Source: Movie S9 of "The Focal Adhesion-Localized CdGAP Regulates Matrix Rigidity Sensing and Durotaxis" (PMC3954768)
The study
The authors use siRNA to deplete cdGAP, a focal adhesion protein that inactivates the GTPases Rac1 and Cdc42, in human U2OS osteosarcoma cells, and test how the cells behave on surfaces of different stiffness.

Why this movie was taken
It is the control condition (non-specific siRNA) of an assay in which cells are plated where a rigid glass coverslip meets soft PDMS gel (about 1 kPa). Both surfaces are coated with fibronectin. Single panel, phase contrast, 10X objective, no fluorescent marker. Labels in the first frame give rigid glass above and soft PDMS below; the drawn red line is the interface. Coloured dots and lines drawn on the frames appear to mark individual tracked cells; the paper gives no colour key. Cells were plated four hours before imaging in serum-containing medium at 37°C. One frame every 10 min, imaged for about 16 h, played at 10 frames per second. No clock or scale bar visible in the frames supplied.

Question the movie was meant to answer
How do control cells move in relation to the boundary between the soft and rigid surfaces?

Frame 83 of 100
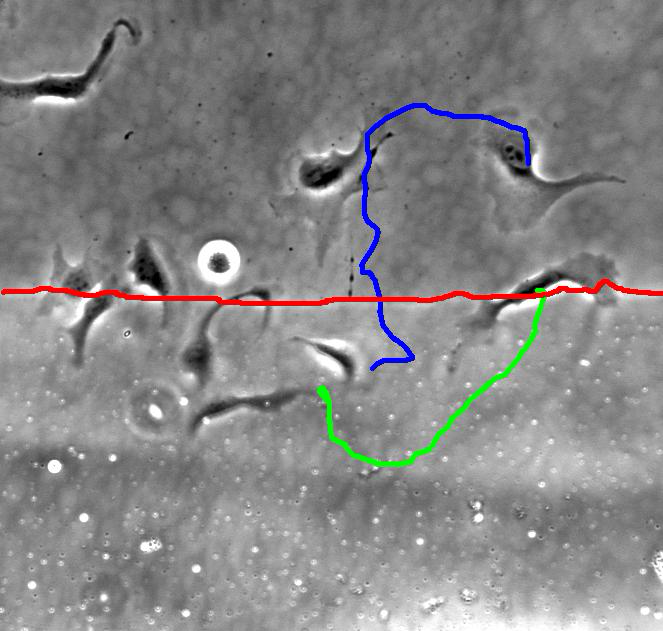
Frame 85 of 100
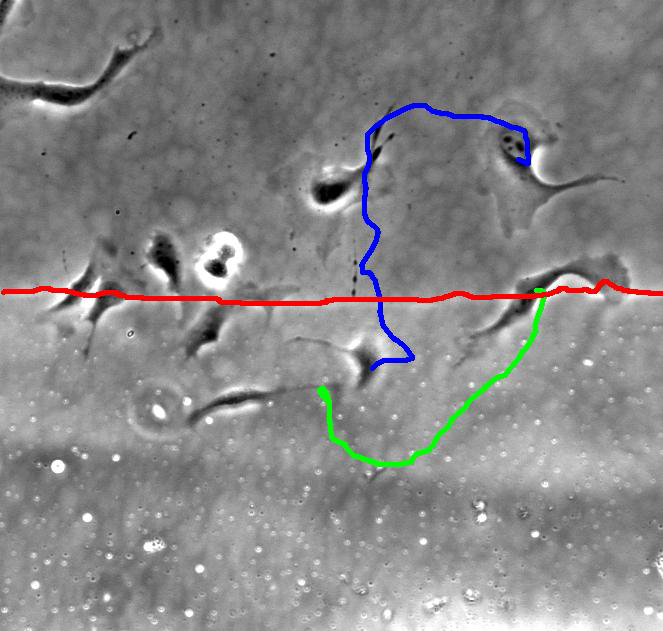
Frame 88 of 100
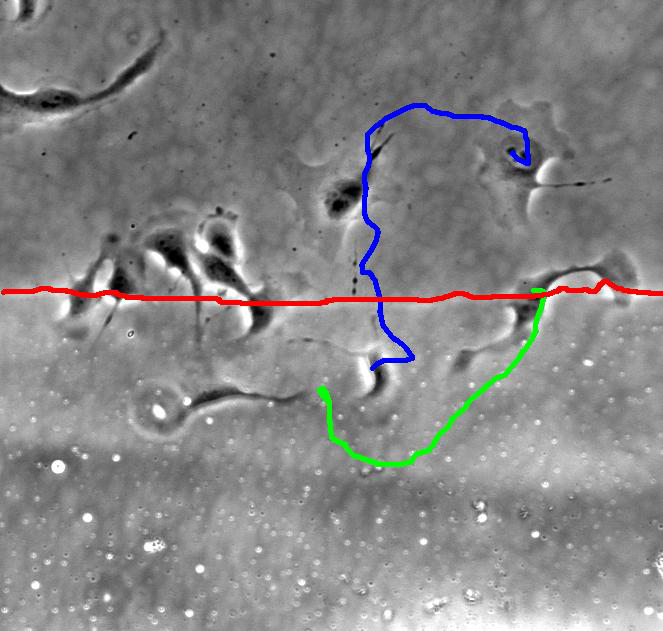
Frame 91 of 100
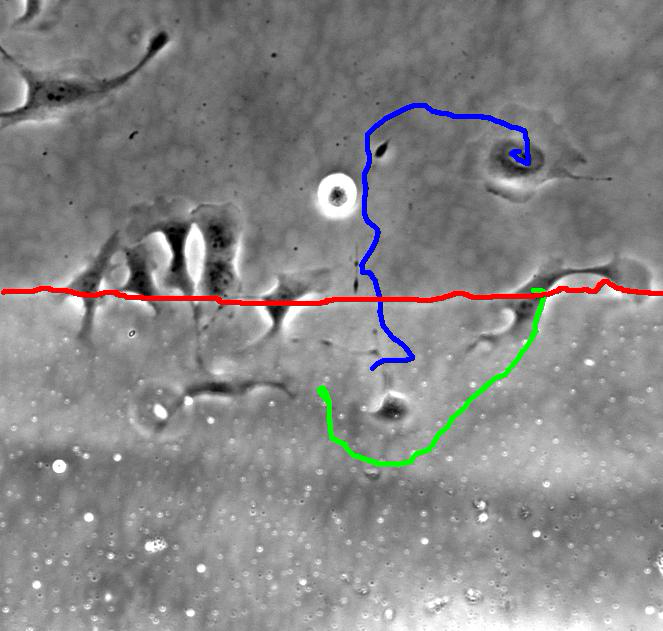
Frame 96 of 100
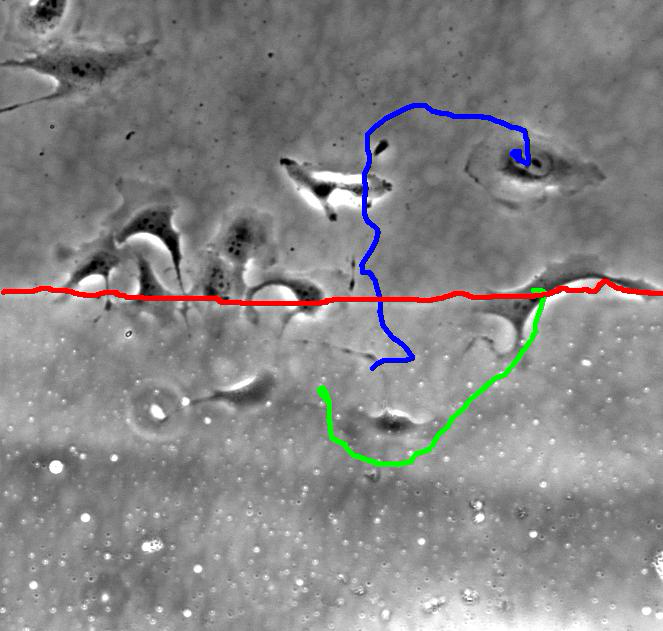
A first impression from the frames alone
Daughters of different mothers form a side-by-side row with fronts toward glass and tapered ends toward gel. By frame 91 several elongated cells stand next to each other, roughly perpendicular to the boundary, with lamellae on the glass side and thin ends at or over the gel edge. By the notes' lineage they come from at least two, probably three, divisions (lowest cell, older boundary cell, glass-born pair). The row loosens by frames 97-100. Shared polarity could arise from stiffness, from mutual contact inhibition leaving only the glass direction free, or from both. If contact contributes, a cluster may read the boundary better than a lone cell, as collective durotaxis does in other systems. The wanderer, alone at the line, stays astride it.

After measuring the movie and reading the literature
Brief row of cells at a stiffness edge
Six daughter cells from three divisions stood for about an hour in a loose row pointing from soft gel onto glass, but two of three lone cells also stood across the edge, so one movie cannot say whether neighbours helped.

What cannot be done comes first. The claim that contact helps cells read a stiffness edge needs many lone and grouped control crossings and groups on uniform glass at a mock line. The paper supplies one control boundary movie, so neither test can be run.

The row itself is real but brief. Image texture near the line is unordered to frame 88, aligned with the boundary normal at 89-94 (peak 0.37), and parallel to the line by 98. Five hand-read axes lie within 19 degrees of the normal at 91; by 96 the order is gone. Cell by cell, only the third cell and the glass-born pair hold the orientation; the others flicker.

The six cells descend from three mothers: the red-track cell, the cyan-track cell and a glass cell. The first reader's count holds, but the lowest dividing cell is not among them, and the glass-born pair is stacked one above the other, without clear tails on gel.

Three tracked control cells met the line alone or nearly so. Two of three stood across it with a front on glass: blue (up to 0.69) and red (up to 0.65). The third, green, lay along the line in all 13 frames sampled, as the first reader said. Blue was linked to a neighbour by a thin process around frames 7-10 and became oblique as it crossed; red rounded for division one frame after its peak. Only blue crossed fully. Of the four row cells not born on glass, two are clearly on glass at the end. These numbers neither show nor exclude a role for neighbours. Within the row, the right-hand cell was oriented without a neighbour on its right, and the left cell leaned toward its neighbour, which is mild evidence against contact.

The simplest account is that each cell responds separately. With a front on glass and a tail on gel a cell must lie across the line, and several at the same stage make a row. A lone cdGAP-depleted cell also stood astride its boundary, broad end toward gel. What sets the front, stiffness or the gel step at the coverslip edge, is untested.

The alignment is not exceptional: on uniform substrates 12-38% of same-size boxes reach it in some direction.

The paper treats durotaxis as individual, plots single tracks and discusses single straddling cells; it does not describe the row. Front-tail polarity at a boundary is published for single fibroblasts (PMC10739161); collective durotaxis concerns cohesive sheets (PMC8786814).

Verdict: one real, short-lived row, probably ordinary, cause untested.

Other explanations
1. Mutual contact sharpens orientation (about 20%). For: the cells are close at f88-94; the order opens as they separate; the lone green cell stays parallel to the line. Against: the right cell, unflanked on its right, was 17 degrees from normal at f91, and the left cell leans toward its neighbour. Decisive test (many lone versus grouped crossings, groups on uniform glass at a mock line) cannot be run with these movies.
2. Collective durotaxis, the cluster reading the edge better (under 5%). Needs crossing success: of the four cluster cells not born on glass, two are clearly on glass at f100, two still at or astride the line; lone cells 1 of 3. Too few to compare. No cohesive sheet is seen.
3. Gel step over the coverslip edge (Methods): a topographic cue, inseparable from stiffness here.
4. Chance plus choosing the best frame (about 10%). On uniform substrate, same-size boxes reach magnitude 0.38 in 12% (S1) and 38% (S2). For single-cell boxes the 90th percentile of magnitude is 0.55 and 0.75, so no single cell here is exceptional.
5. The glass pair's vertical stacking may reflect how it separated after division.

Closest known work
Nearest: PMC10739161 (opened at passages). Single fibroblasts gain motile polarity within a few hours of the leading edge passing onto the stiff side, leading edge stiff and trailing edge soft. Same: front and tail at a sharp boundary. Differs: isolated 3T3 cells on gelatin; no neighbours. What is left as new is only that several daughters showed this side by side for about an hour, once.
PMC8786814 (opened at passages): theory of collective durotaxis in cohesive monolayers; here the cells are loose. 
PMC3954768 (source, opened): individual durotaxis. 
PMC5536867, PMC12083869 (contact inhibition) and PMC8077938 (mechanical interaction through substrate): abstracts only, leads.

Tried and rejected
My first version said lone cells polarise equally well, so contact is not supported. Rejected on recount: 2 of 3, and blue is not strictly alone. Also rejected: alignment magnitude as evidence of a special state; drift or repeated frames; a like row in the cdGAP boundary movie. Crossing times: blue about 11 frames from front on glass to nucleus over the line, cluster cells roughly 8-14, all by eye; not used as evidence.

